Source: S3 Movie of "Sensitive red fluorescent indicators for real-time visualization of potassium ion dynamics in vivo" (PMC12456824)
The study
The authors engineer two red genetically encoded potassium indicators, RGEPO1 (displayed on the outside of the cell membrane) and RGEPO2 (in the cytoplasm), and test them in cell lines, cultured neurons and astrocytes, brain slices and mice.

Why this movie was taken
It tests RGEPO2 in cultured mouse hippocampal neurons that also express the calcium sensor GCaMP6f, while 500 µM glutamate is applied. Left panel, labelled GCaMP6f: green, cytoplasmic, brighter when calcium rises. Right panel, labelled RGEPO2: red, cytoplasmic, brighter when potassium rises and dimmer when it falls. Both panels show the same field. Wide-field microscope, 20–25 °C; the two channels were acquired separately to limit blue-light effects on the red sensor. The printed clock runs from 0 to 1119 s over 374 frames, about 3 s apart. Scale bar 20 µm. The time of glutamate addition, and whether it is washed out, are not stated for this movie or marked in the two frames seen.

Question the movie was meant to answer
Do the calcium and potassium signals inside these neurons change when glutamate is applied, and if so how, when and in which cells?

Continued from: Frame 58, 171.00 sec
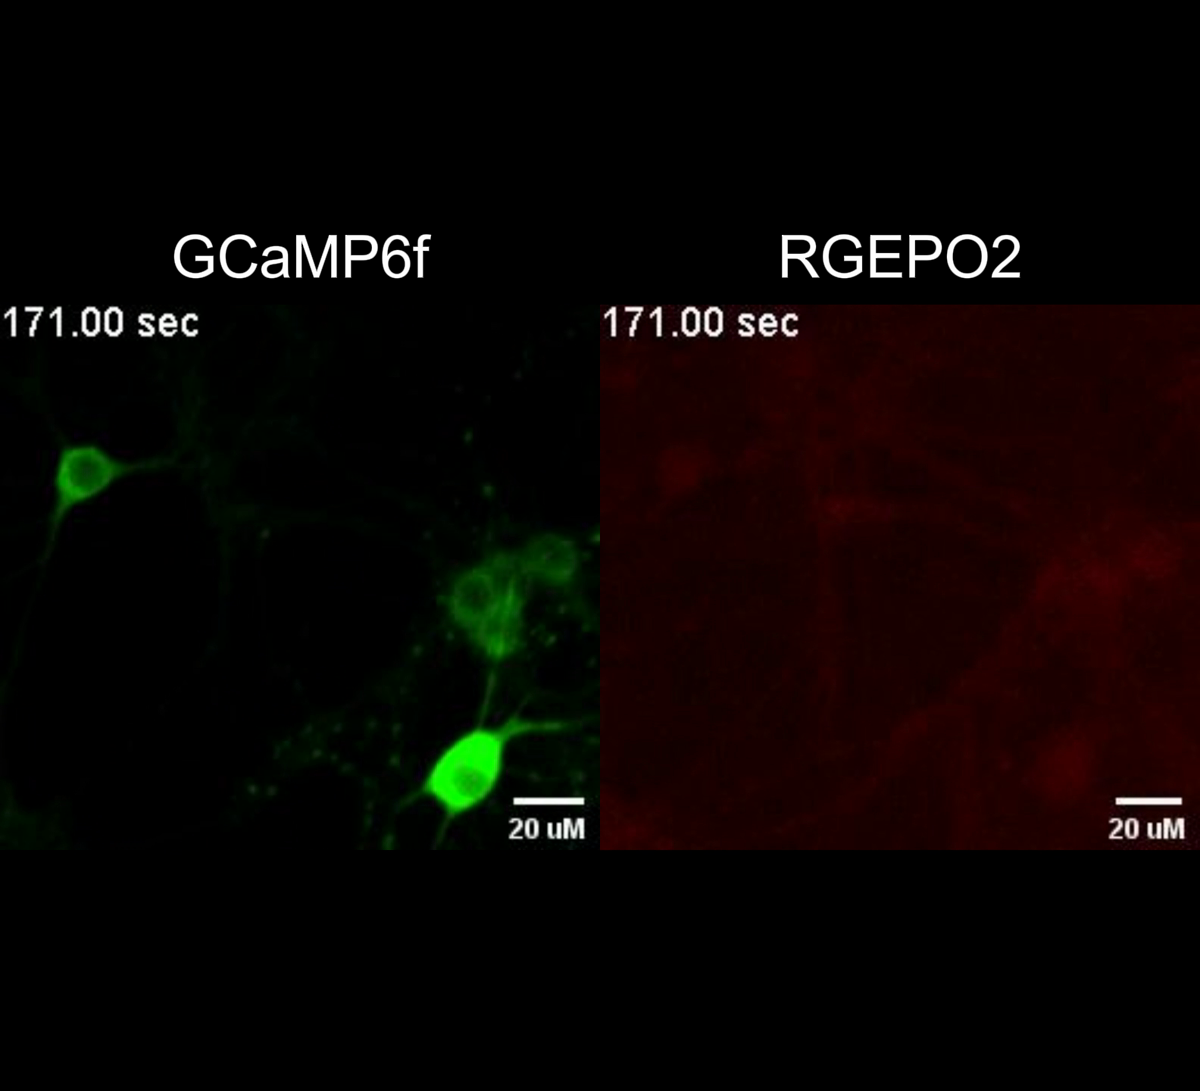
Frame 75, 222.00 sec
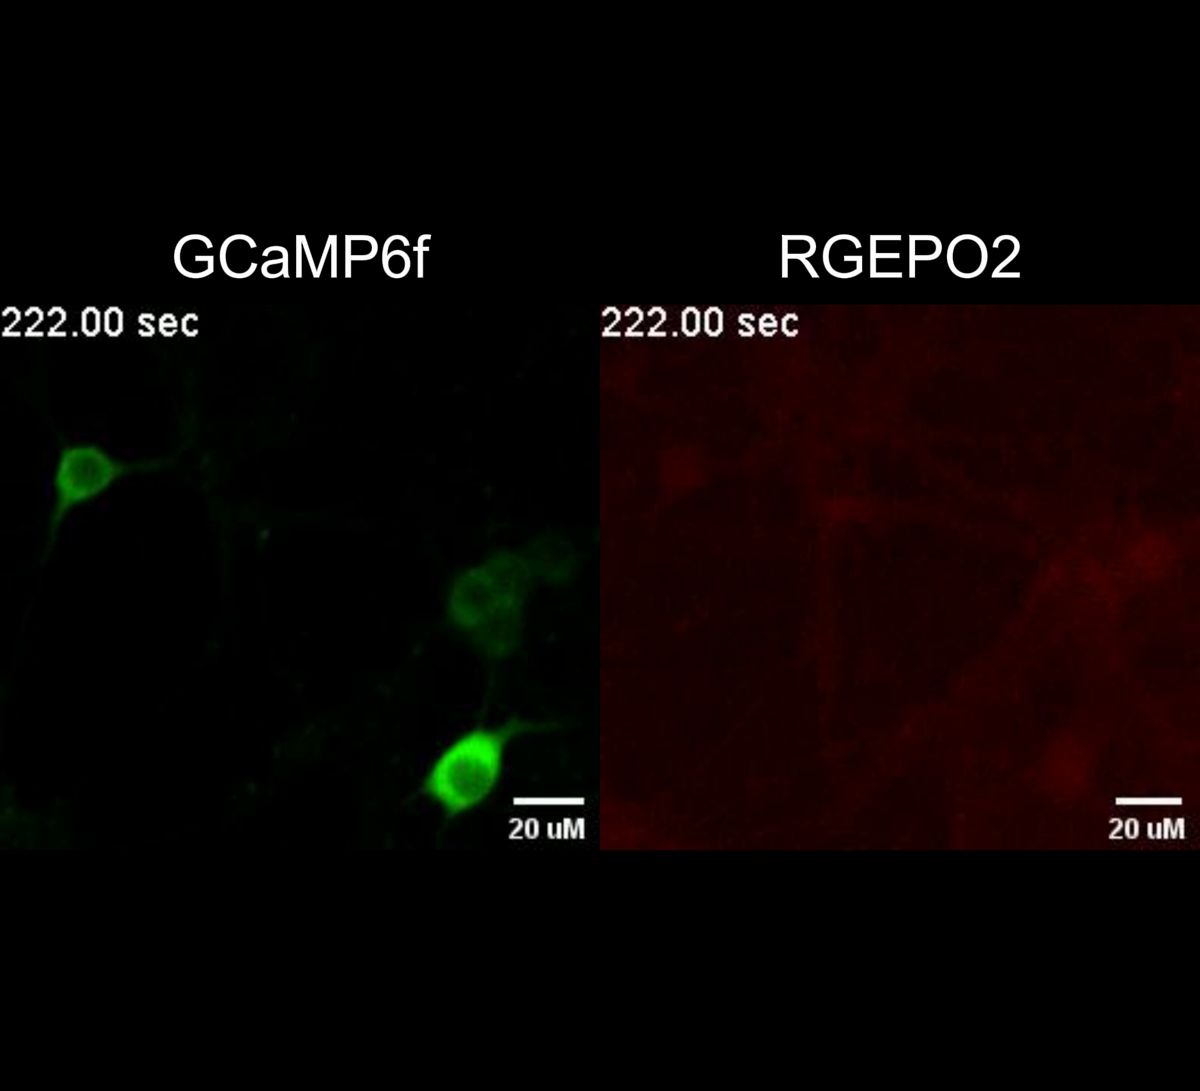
The second calcium wave fades over 20-30 s, potassium dips with it, and then both recover. GCaMP6f in the paler soma, the lowest clustered soma and the dotted neurites declines smoothly and is back near its earlier level by about 200 s, a course expected from extrusion after a burst of entry. A few seconds behind the calcium, RGEPO2 falls in the paler soma from about 45% to 34% of its start by 186 s and slightly in the other main somata. Opposite changes in the two sensors, in this order, support a real second depolarization with potassium efflux.

Potassium then starts back. RGEPO2 in the paler soma climbs past its pre-wave level to nearly half of its start by 222 s, while the lower neuron and one clustered soma edge upward and the isolated neuron stays flat. The Na⁺/K⁺-ATPase is thus probably overtaking the leak first in the paler cell.

The neuron below holds its calcium until about 207 s and then drops steeply, leaving a cytoplasmic ring around a wide, probably nuclear, dim region. With no matching drop in the isolated neuron or cluster, late clearance of its own load is the likeliest cause.

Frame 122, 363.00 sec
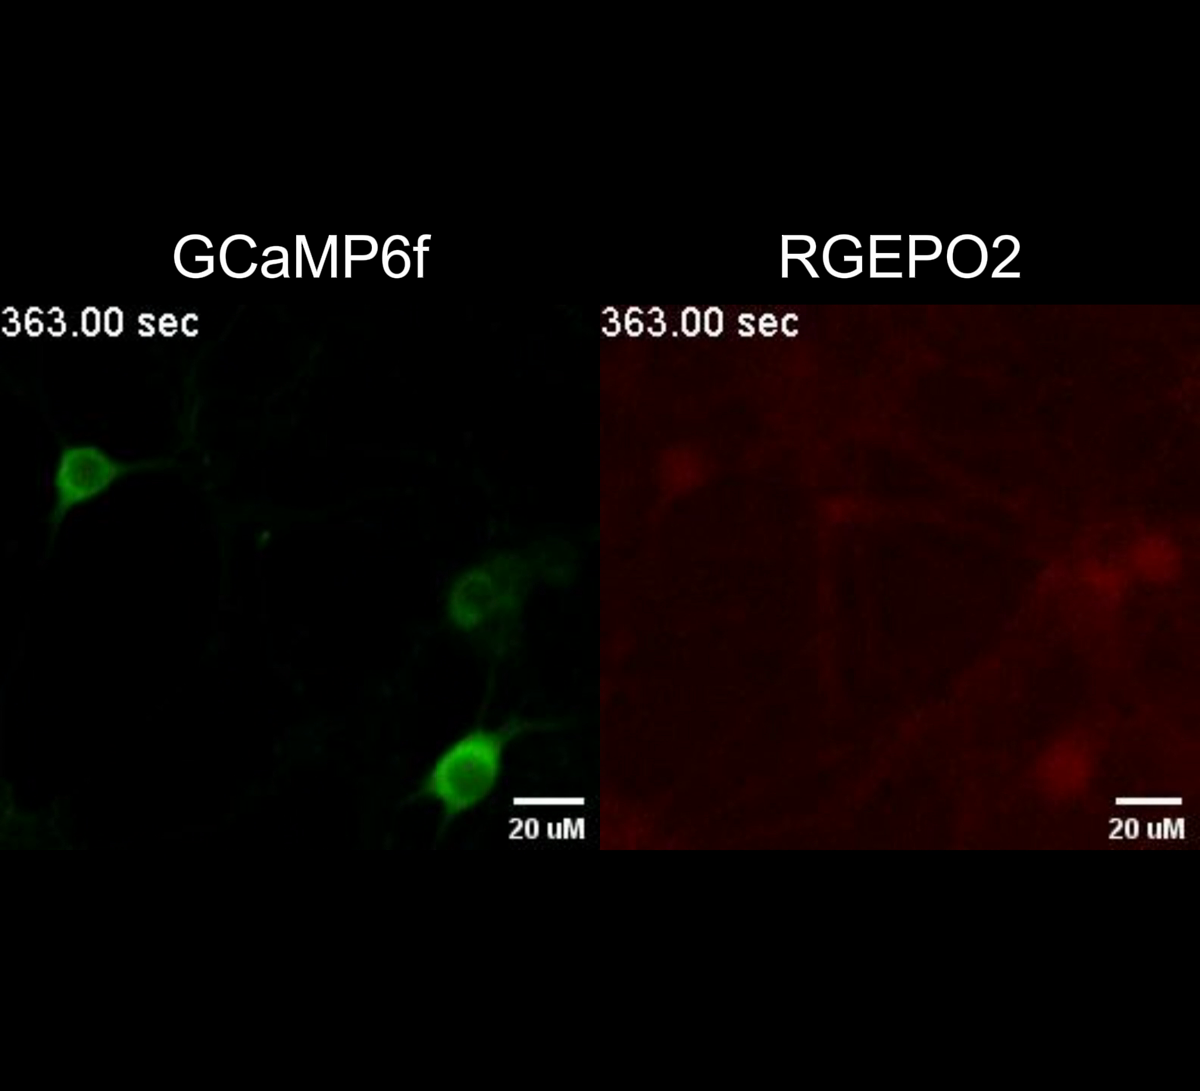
The neurons regain potassium throughout this interval, at very different rates. RGEPO2 in the paler soma climbs to about three quarters of its start, the lower neuron and two clustered somata reach about a third, and the isolated neuron and the remaining clustered soma only about a fifth. The Na⁺/K⁺-ATPase is probably outpacing efflux as fading glutamate current and repolarization reduce the leak. Recovery from acidification could contribute, but bleaching cannot explain a rise.

Calcium stops falling smoothly. The lower neuron finishes its steep drop by about 234 s, to roughly four times its resting signal, and then levels off. From about 250 s its GCaMP6f swings up and down every 10-20 s, by up to about 40%, in the nuclear region, cytoplasm and dendrite together, and the cluster and paler soma swing in step. The isolated neuron stays almost flat, which rules out a flickering lamp, and RGEPO2 does not swing, which argues against focus jitter. Returning synaptic activity, as potassium gradients recover, is the likeliest cause, though 3 s sampling cannot show spikes. Refilling apparently need not wait for calcium to clear.

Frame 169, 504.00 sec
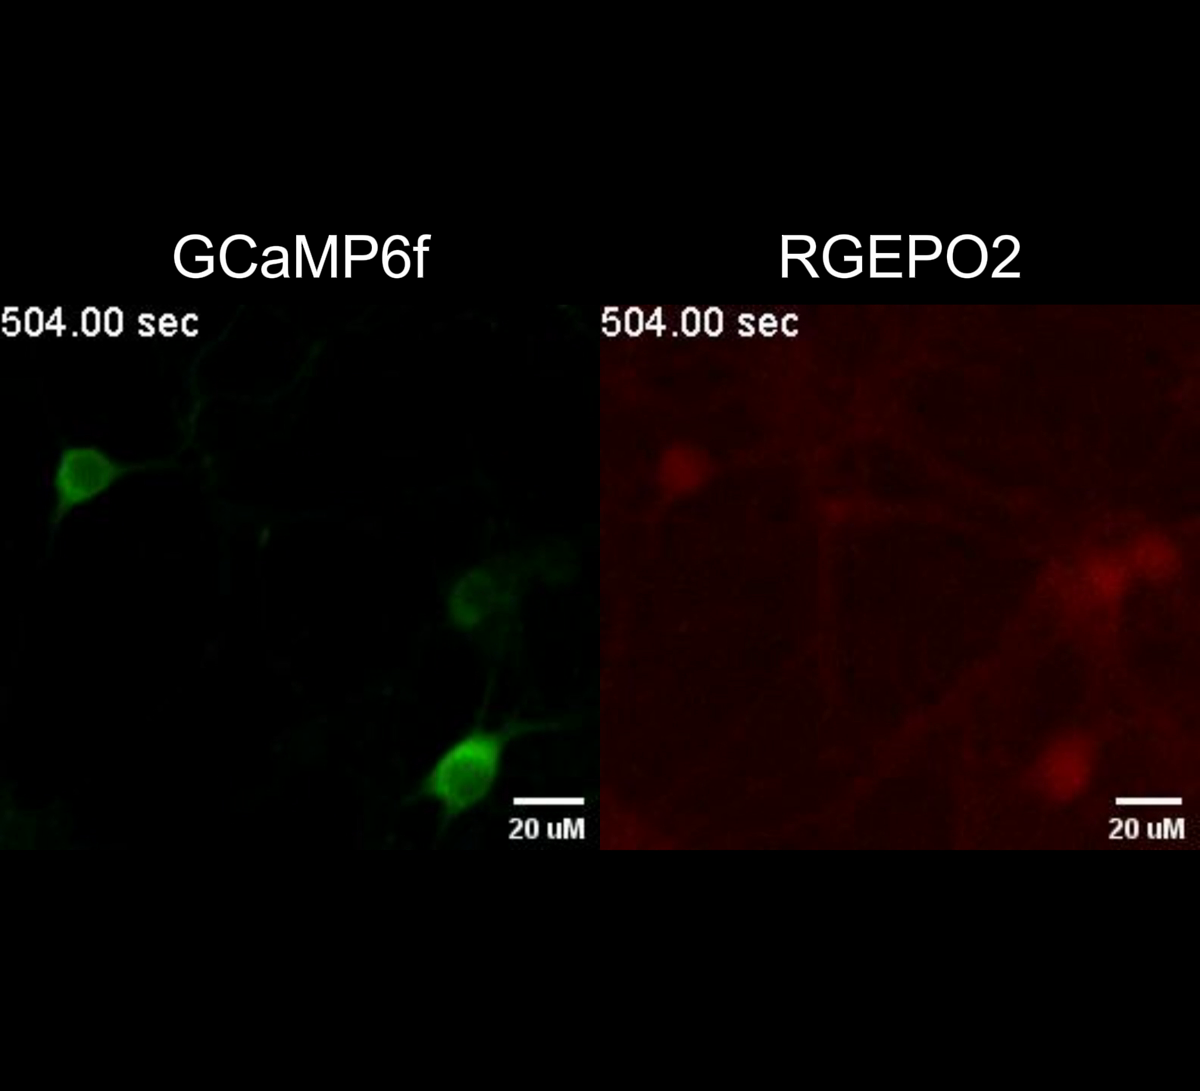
The neurons keep regaining potassium while shared calcium swings continue and slow clearance goes on beneath them. RGEPO2 rises in one clustered soma from about 31% to 46% of its start, in the lower neuron and the lowest clustered soma from about a third to 41%, and in the isolated neuron from 20% to 29%. The paler neighbour is levelling off near 80%, so it has almost finished while the others are still well short. The Na⁺/K⁺-ATPase is probably refilling a large deficit at a modest rate, slowed by room temperature. Continued refilling argues against complete energy failure, although pH recovery could add to the rise.

GCaMP6f in the lower neuron still rises and falls within tens of seconds, together with the cluster and paler soma, around a slowly sinking mean, as expected if bursts of entry recur while extrusion gains ground. Two clustered somata come close to their resting signal. The isolated soma dims only about 10% and remains more than four times its resting brightness, with the first faint swings of its own. Mitochondria may be releasing stored calcium there, or residual sodium load may be weakening Na⁺/Ca²⁺ exchange. Potassium recovery therefore does not ensure prompt calcium recovery.

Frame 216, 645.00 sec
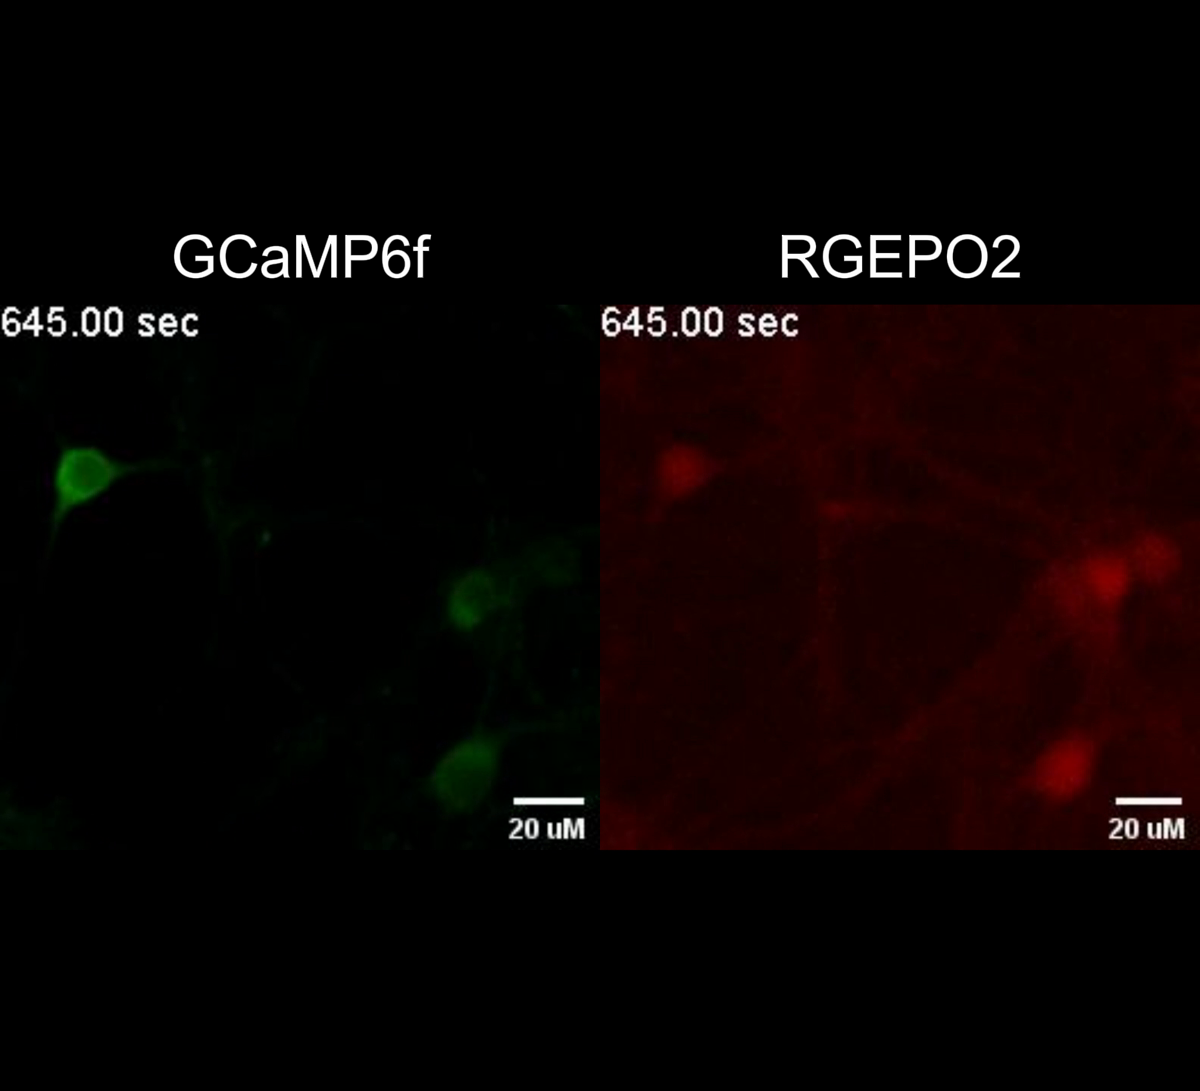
The neuron below the cluster, the slowest to clear its calcium, drops most of its remaining load. Its GCaMP6f peaks at about 525 s, then falls through continuing swings to less than half by 576 s, and settles a little above its resting signal. Its dendrites fade too, and the nuclear outline disappears as the cytoplasm dims to a similar level. The isolated neuron and the brightest clustered soma show no matching drop, which argues against a focus shift. In other neurons, mitochondria slowly releasing stored calcium can hold cytosolic calcium on a plateau that ends once they empty; that may have happened here. Renewed Na⁺/Ca²⁺ exchange, as sodium is pumped out, could also contribute.

The isolated neuron now joins the shared activity: from about 600 s its GCaMP6f fluctuates in step with the cluster, and 645 s falls on one of these peaks. Coupling between distant cells points to returning network firing.

RGEPO2 rises in the lower neuron from 41% to 55% of its start and in one clustered soma from 46% to 60%, while the isolated soma gains less, to 37%. The Na⁺/K⁺-ATPase is thus probably still refilling them, each on its own schedule.

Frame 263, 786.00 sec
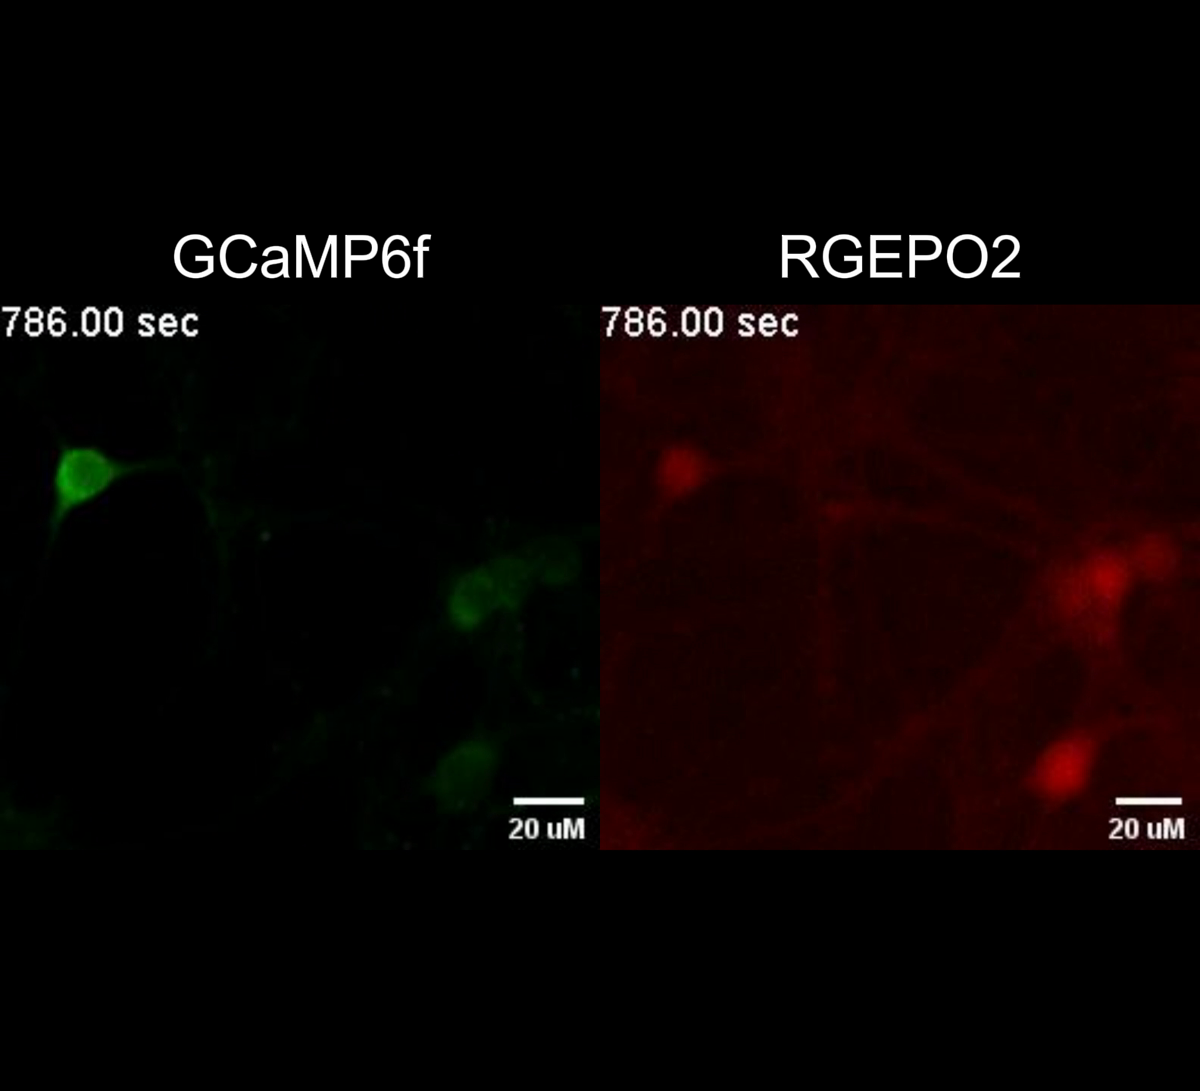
The isolated neuron and the cluster now raise and clear calcium together again and again, as expected of a network that is firing once more. Shared GCaMP6f peaks come near 645, 681, 708, 726 and 786 s; the largest, at 726 and 786 s, nearly double the isolated neuron's signal, brighten its proximal dendrites and bring up the paler soma. Between them calcium falls back within 10-20 s, so extrusion works, although the isolated neuron's troughs stay more than three times above rest. As potassium gradients recover and the membrane repolarizes, sodium channels regain availability and synaptic input can again drive calcium entry.

The lower neuron takes little part. Its GCaMP6f sinks to its starting brightness by about 690 s and then slightly below it, so its load is cleared, with slight bleaching possible.

Potassium refilling continues at different speeds. RGEPO2 rises in the lower neuron from 55% to 69% of its start and clearly in two clustered somata; a third clustered soma levels off near 68% from about 720 s, the isolated soma gains only a little, and the paler one stays level. No soma shows a dip at the calcium peaks, so any accompanying efflux is too small to detect.

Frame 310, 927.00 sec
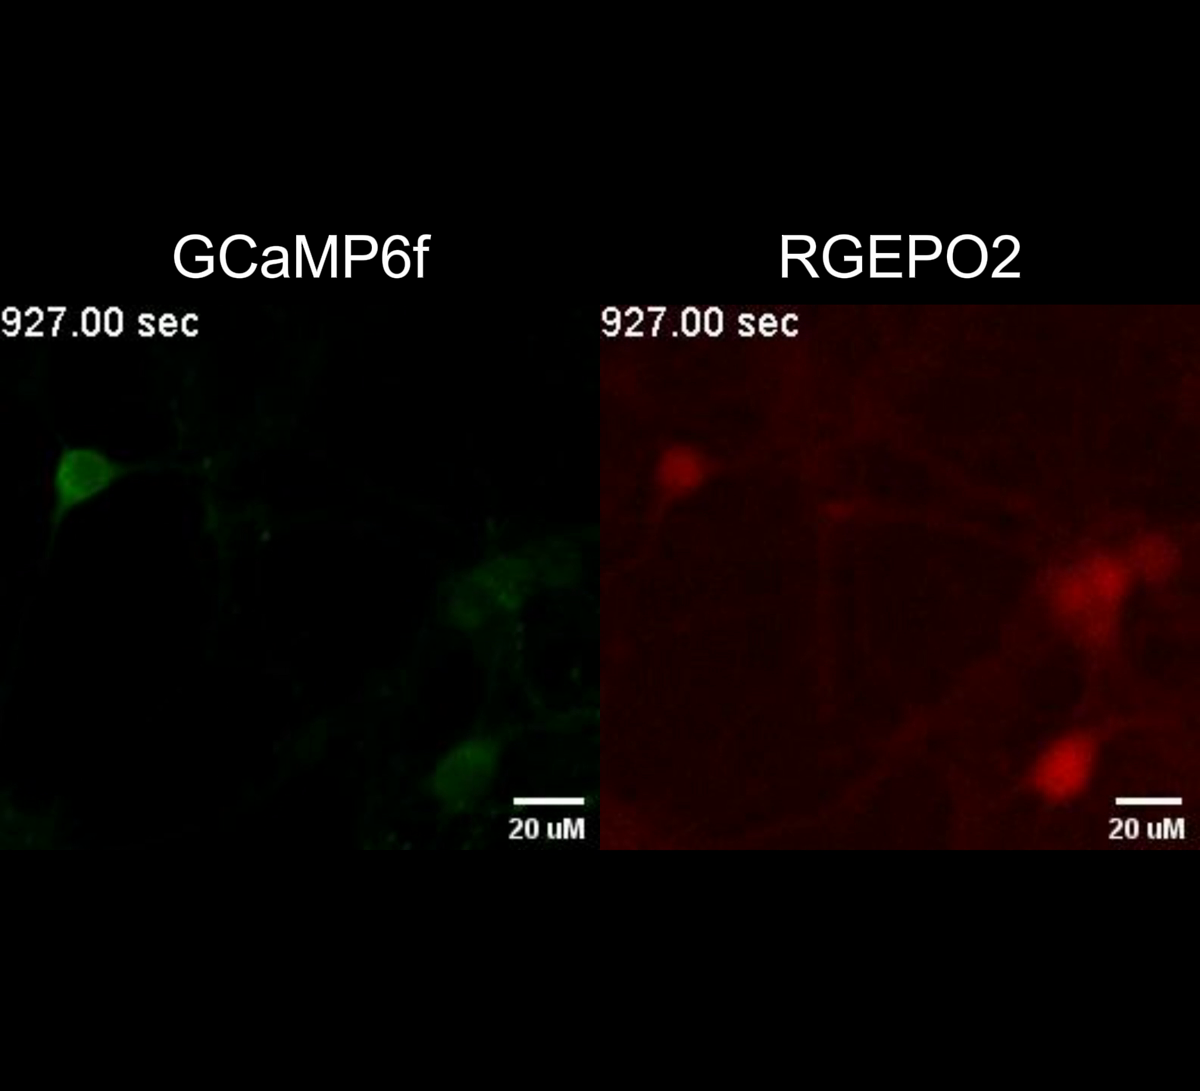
The neurons fire calcium transients together at a quickening pace, as expected if network activity is returning. Large shared GCaMP6f peaks come at 786, 837 and 900 s, with smaller ones every 9-15 s between them. One clustered soma now responds most strongly, reaching about five times its trough at 837 and 900 s, and the linking process and fine neurites light up with it. The lower neuron joins the larger peaks more modestly while its own baseline creeps up. Synaptic input and reopened sodium and calcium channels probably drive these rises, with extrusion returning the cells within one to three frames, though release from internal stores could also contribute. The isolated soma's troughs keep sinking but stay well above rest.

Potassium recovery diverges between cells. RGEPO2 still rises in the lower neuron, from 69% to 80% of its start, and in two clustered somata, and slightly in the isolated one. The clustered soma with the strongest transients instead begins to lose signal, from 68% to 63%. Repeated firing may be draining it faster than the Na⁺/K⁺-ATPase refills it, but pH change or a small focus shift in one cell would look similar. No dip is resolved at single peaks.

